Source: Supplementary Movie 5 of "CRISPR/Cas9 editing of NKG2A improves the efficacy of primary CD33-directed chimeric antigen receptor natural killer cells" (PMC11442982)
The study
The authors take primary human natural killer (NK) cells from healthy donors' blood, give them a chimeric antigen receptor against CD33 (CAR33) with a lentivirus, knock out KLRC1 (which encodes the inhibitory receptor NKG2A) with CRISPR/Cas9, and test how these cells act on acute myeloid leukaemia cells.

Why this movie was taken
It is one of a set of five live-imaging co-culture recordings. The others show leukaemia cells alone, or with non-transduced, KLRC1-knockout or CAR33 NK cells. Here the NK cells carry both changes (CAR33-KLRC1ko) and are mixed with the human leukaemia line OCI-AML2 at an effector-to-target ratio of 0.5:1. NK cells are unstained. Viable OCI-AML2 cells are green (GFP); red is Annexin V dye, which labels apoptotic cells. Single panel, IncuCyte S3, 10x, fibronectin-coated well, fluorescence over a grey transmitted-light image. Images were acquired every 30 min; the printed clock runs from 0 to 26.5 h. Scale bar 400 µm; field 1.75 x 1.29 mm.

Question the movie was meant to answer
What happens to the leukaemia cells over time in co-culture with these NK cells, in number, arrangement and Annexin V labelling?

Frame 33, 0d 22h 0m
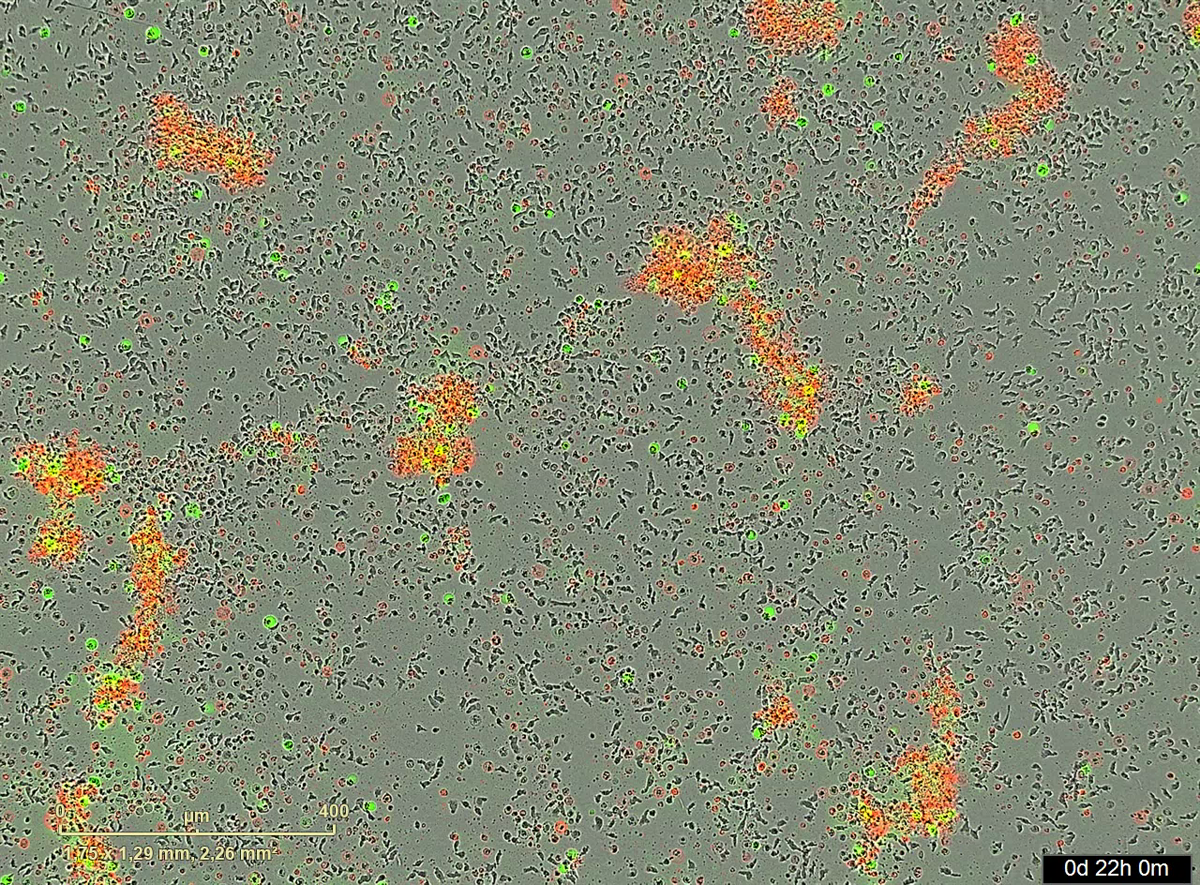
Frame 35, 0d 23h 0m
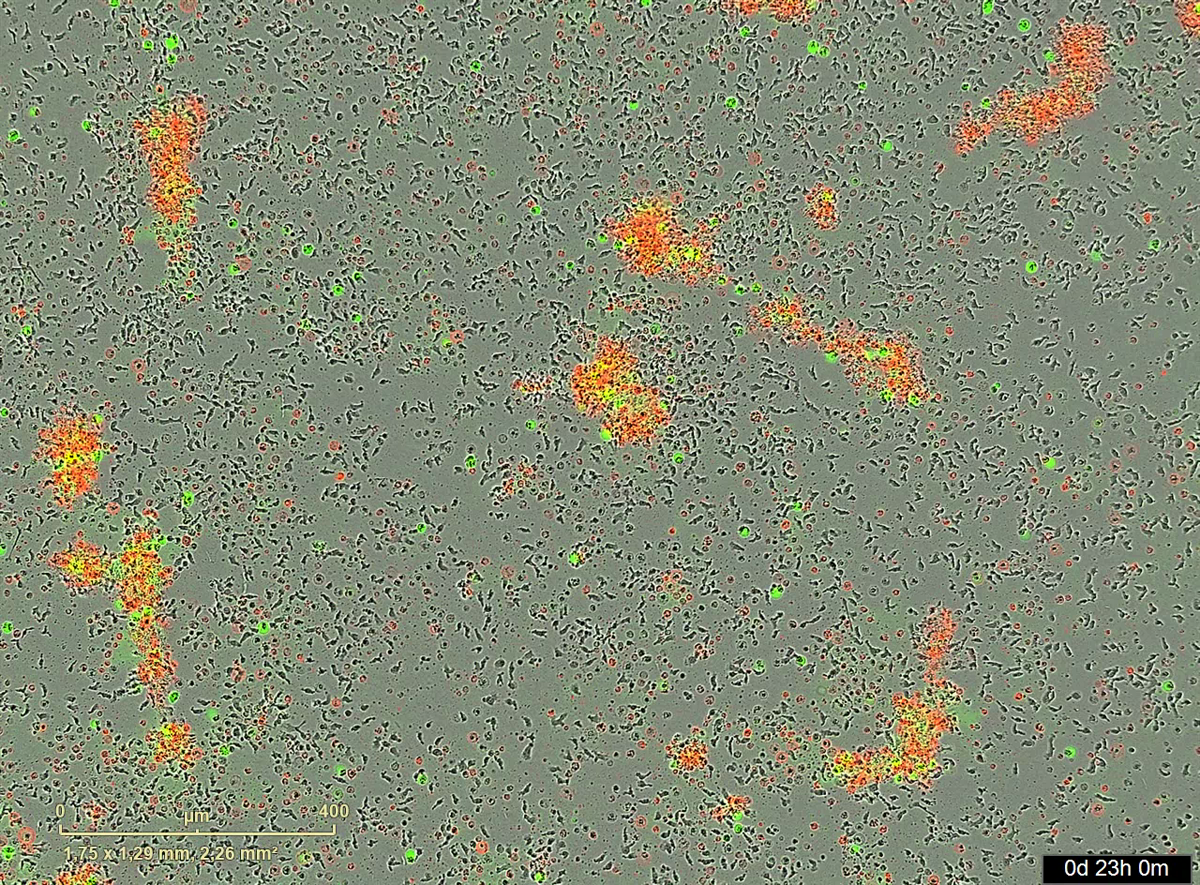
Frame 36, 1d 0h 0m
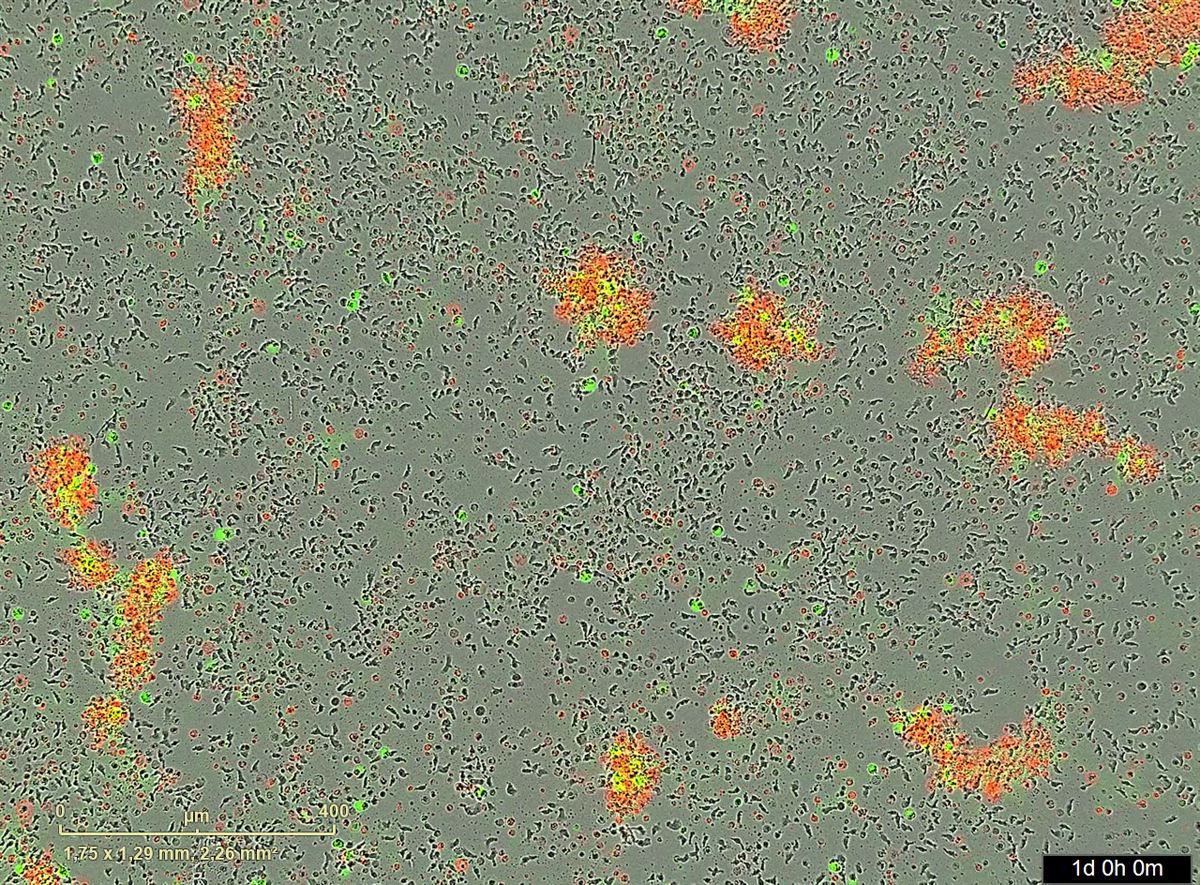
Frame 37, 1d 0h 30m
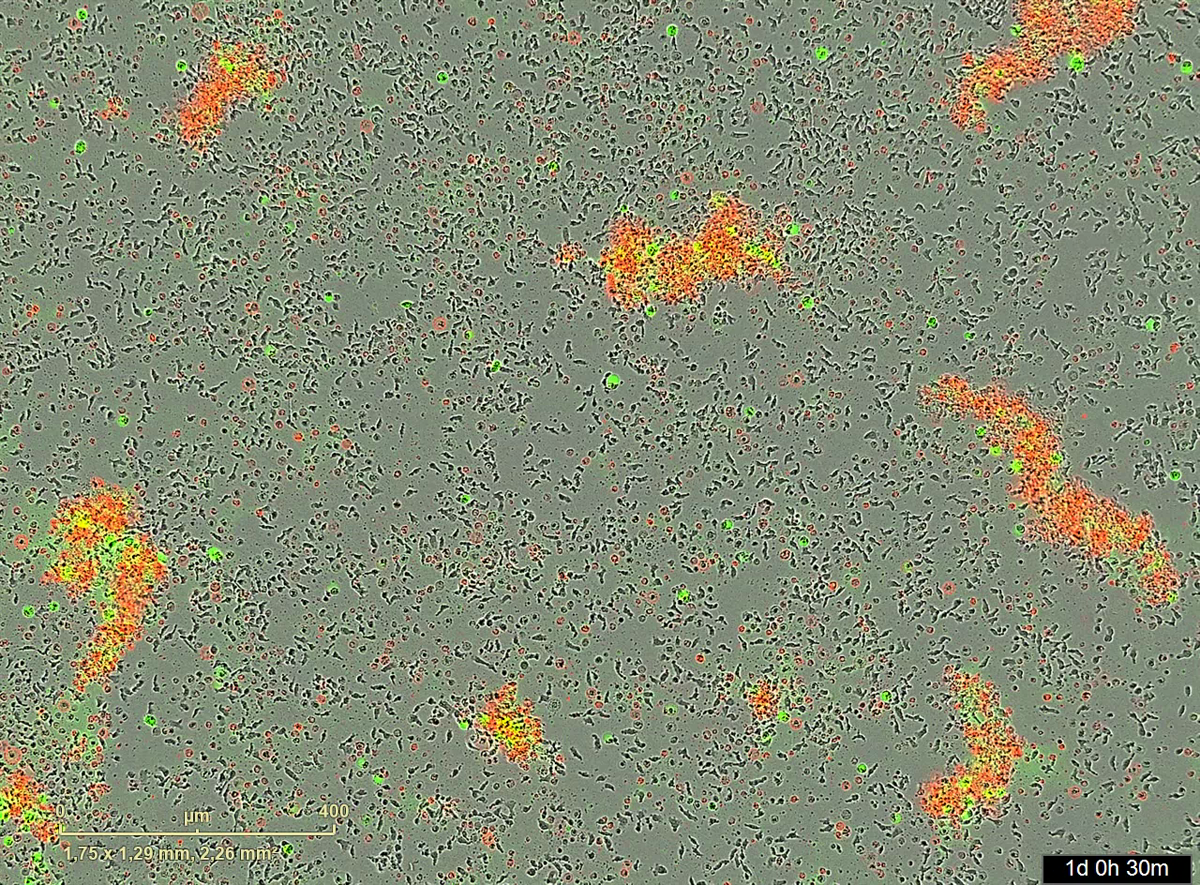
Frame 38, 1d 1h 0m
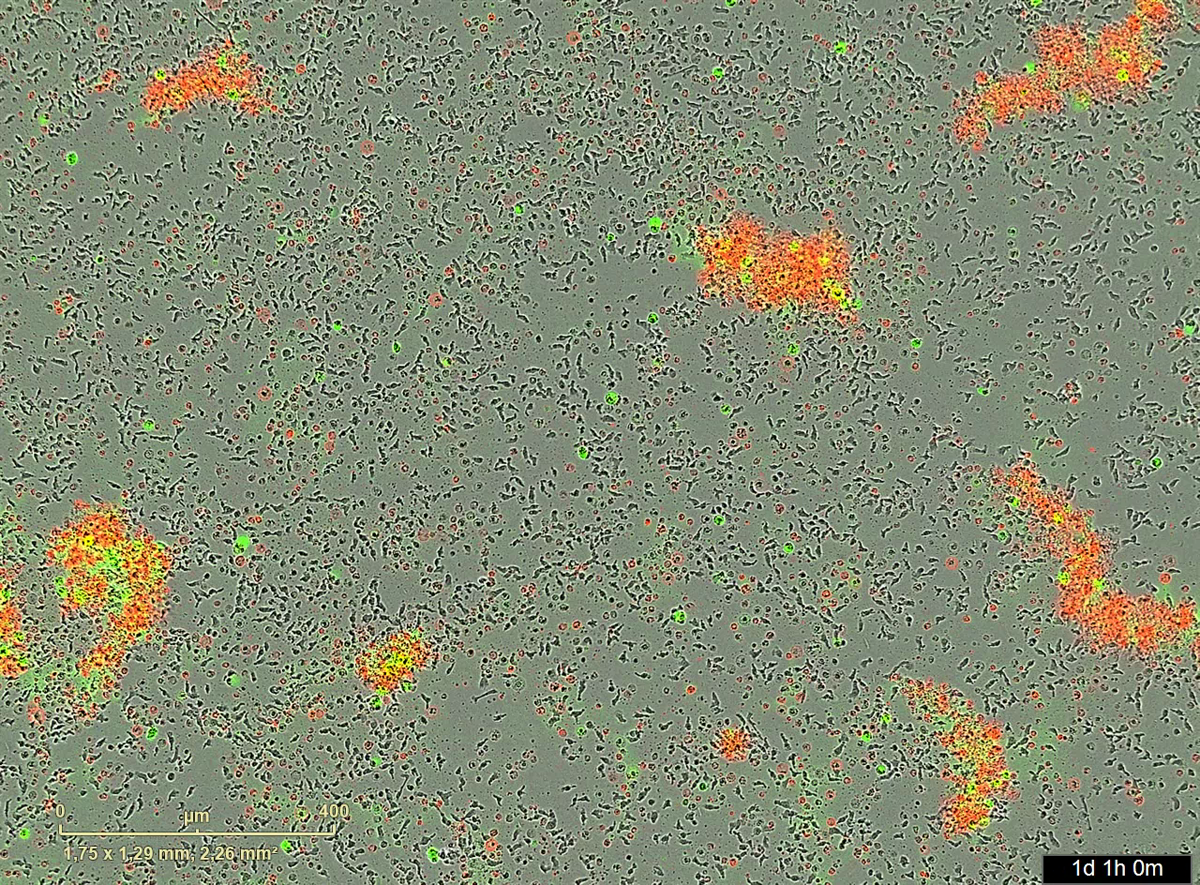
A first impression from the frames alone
Late survivors are isolated, bright and unusually large despite abundant neighbouring NK cells. Seen: sparse round GFP-positive, Annexin V-negative cells remain to 26.5 h, several visibly larger than cells at 0 h, with elongated unlabelled cells near them. My notes measured a median diameter of about 15 against 12.5 µm. Inference: survivors may be CD33-low, apoptosis-resistant, arrested in G2 or polyploid after sublethal attack; size could also come from growth, flattening, doublets or brighter GFP display. A size-linked escape state would be more informative than simple missed contacts.

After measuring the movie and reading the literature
Last leukaemia cells outside clumps are larger
In three recordings where NK cells kill leukaemia cells strongly, the still-green cells left outside the clumps are larger than at the start, which does not happen in leukaemia cells alone, but whether these are resistant, arrested or injured cells is untested.

First the limits. There is one well per condition, no cell could be followed from the start, and nothing here reports DNA content, CD33 or membrane integrity. The reader's causes are therefore untested. The claim that late large cells are Annexin-negative is also unproven: 5 of 10 hand-picked cells exceed the crosstalk-corrected red cut.

The size observation stands. Green cells outside clumps become larger as killing proceeds. Half-maximum GFP diameter, which does not depend on brightness, rises from 10.3 to 12.8 µm. In a second segmentation, cells above 13 µm go from 91 of 907 to 21 of 32.

The other movies tie this to killing. The same fraction rises to 49% with KLRC1-knockout and 40% with CAR33 NK cells, rises mildly from 4.4 to 8.5% with non-transduced NK cells, and stays at 5% in leukaemia alone. So 3 of 3 strongly killing cultures show it. As knockout NK cells carry no CAR, CD33 loss is not a general explanation.

Small cells go faster: 1.3% of the smaller class remain in the main movie against 23% of the larger. Yet large cells first increase from 91 to 133 while the total falls threefold. Selective loss alone does not give that, unless large cells leave clumps, whose interior cannot be segmented. I favour selective loss with some enlargement.

Many late cells also look odd: a smooth, clear, GFP-filled area with the dark body to one side. It is flagged in 10 of 32 late cells, none of 907 at the start, and 2 of 1343 in leukaemia alone. Random offset directions and fairly sharp GFP edges argue against a channel shift. But this does not explain the size shift. Unflagged late cells have the same median, 14.1 µm; flagged cells are nearly as frequent among smaller cells; CAR33 cultures enlarge with 5 of 371 flagged. The phase rim on the clear side is weak, no late cell passes the phase registration filter, and one large cell linked by eye over 2.5 h looks granular in frame 38. Blister is possible, not shown.

Unlabelled neighbours are no denser than at random points, and include corpses.

The paper's text and Fig. 4 report loss of green signal, Annexin clusters and caspase cleavage in sorted survivors, not cell size; the review file adds nothing on it. The nearest work I opened shows arrested cells resisting NK perforin. What is left as new is the size shift within one day, a lead for DNA and viability staining.

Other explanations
1) Pure selection of initially large cells. For: 21 late large cells are fewer than 91 initial. Against: count first rises to 133, and fraction >15 µm goes 0.8 -> 34%. 25%. 2) Arrest, G2 or polyploidy after sublethal attack (reader). For: integrated GFP rises with size; non-lucent late cells are also large; arrest can give NK resistance. Against: that resistance is reported at about 72 h; no DNA data. 25%. 3) CD33-low escape. Against: shift also occurs with KLRC1ko NK cells lacking the CAR. No marker data. 10%. 4) Defocus, cells perched on debris, movement between exposures, overlay effects. For: 0 of 37 late cells pass phase registration, weak clear-side rim. Against: half-maximum size does not depend on brightness; edges only slightly softer (0.24 against 0.27); leukaemia alone does not shift. 20%. 5) Clump sorting: small green cells enter clumps more, large ones stay outside. Not testable, as cells inside clumps cannot be segmented. 15%. 6) Ordinary growth over time: against, alone 5.7 -> 5.1% >13 µm. Crowding in that well could restrain size. 5%. Percentages overlap since causes may combine.

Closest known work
Nearest opened: PMC8785960 (passages). Irradiated or drug-arrested cancer cells resist NK killing through poor perforin pore formation, about 72 h after irradiation. Same: a cell state that could favour large cells. Differs: induced beforehand; no size enrichment during an NK assay in the passages read. Left as new: the size shift of remaining green leukaemia cells within 26.5 h, in 3 of 3 strongly killing movies. PMC8410835 (opened in passages): reversible sublethal perforin hits by CTL, recovery minutes to hours; no size shift in passages read; says B lymphoma killing is yes/no. PMC8323262 (abstract only): NK cells cause diverse death modes. PMC13257396 and PMC13591023 (abstracts only): polyploid giant cells under other stress.

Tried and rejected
Blister as the main cause of size: dropped, because removing flagged cells leaves the median at 14.1 µm and CAR33 shifts with 1.3% flagged. First bubble detector missed 5 of 7 positives, its null discarded; second finds 5 of 10. Phase-ring sizing fails late. Uncorrected red cut drops bright green cells by display crosstalk. Global channel shift rejected by random offsets. Avoidance or enrichment of neighbours: ring occupancy equals random. Long tracking to 0 h judged infeasible at 30-60 min gaps with moving clumps; not attempted by algorithm. One gallery script returned nothing.

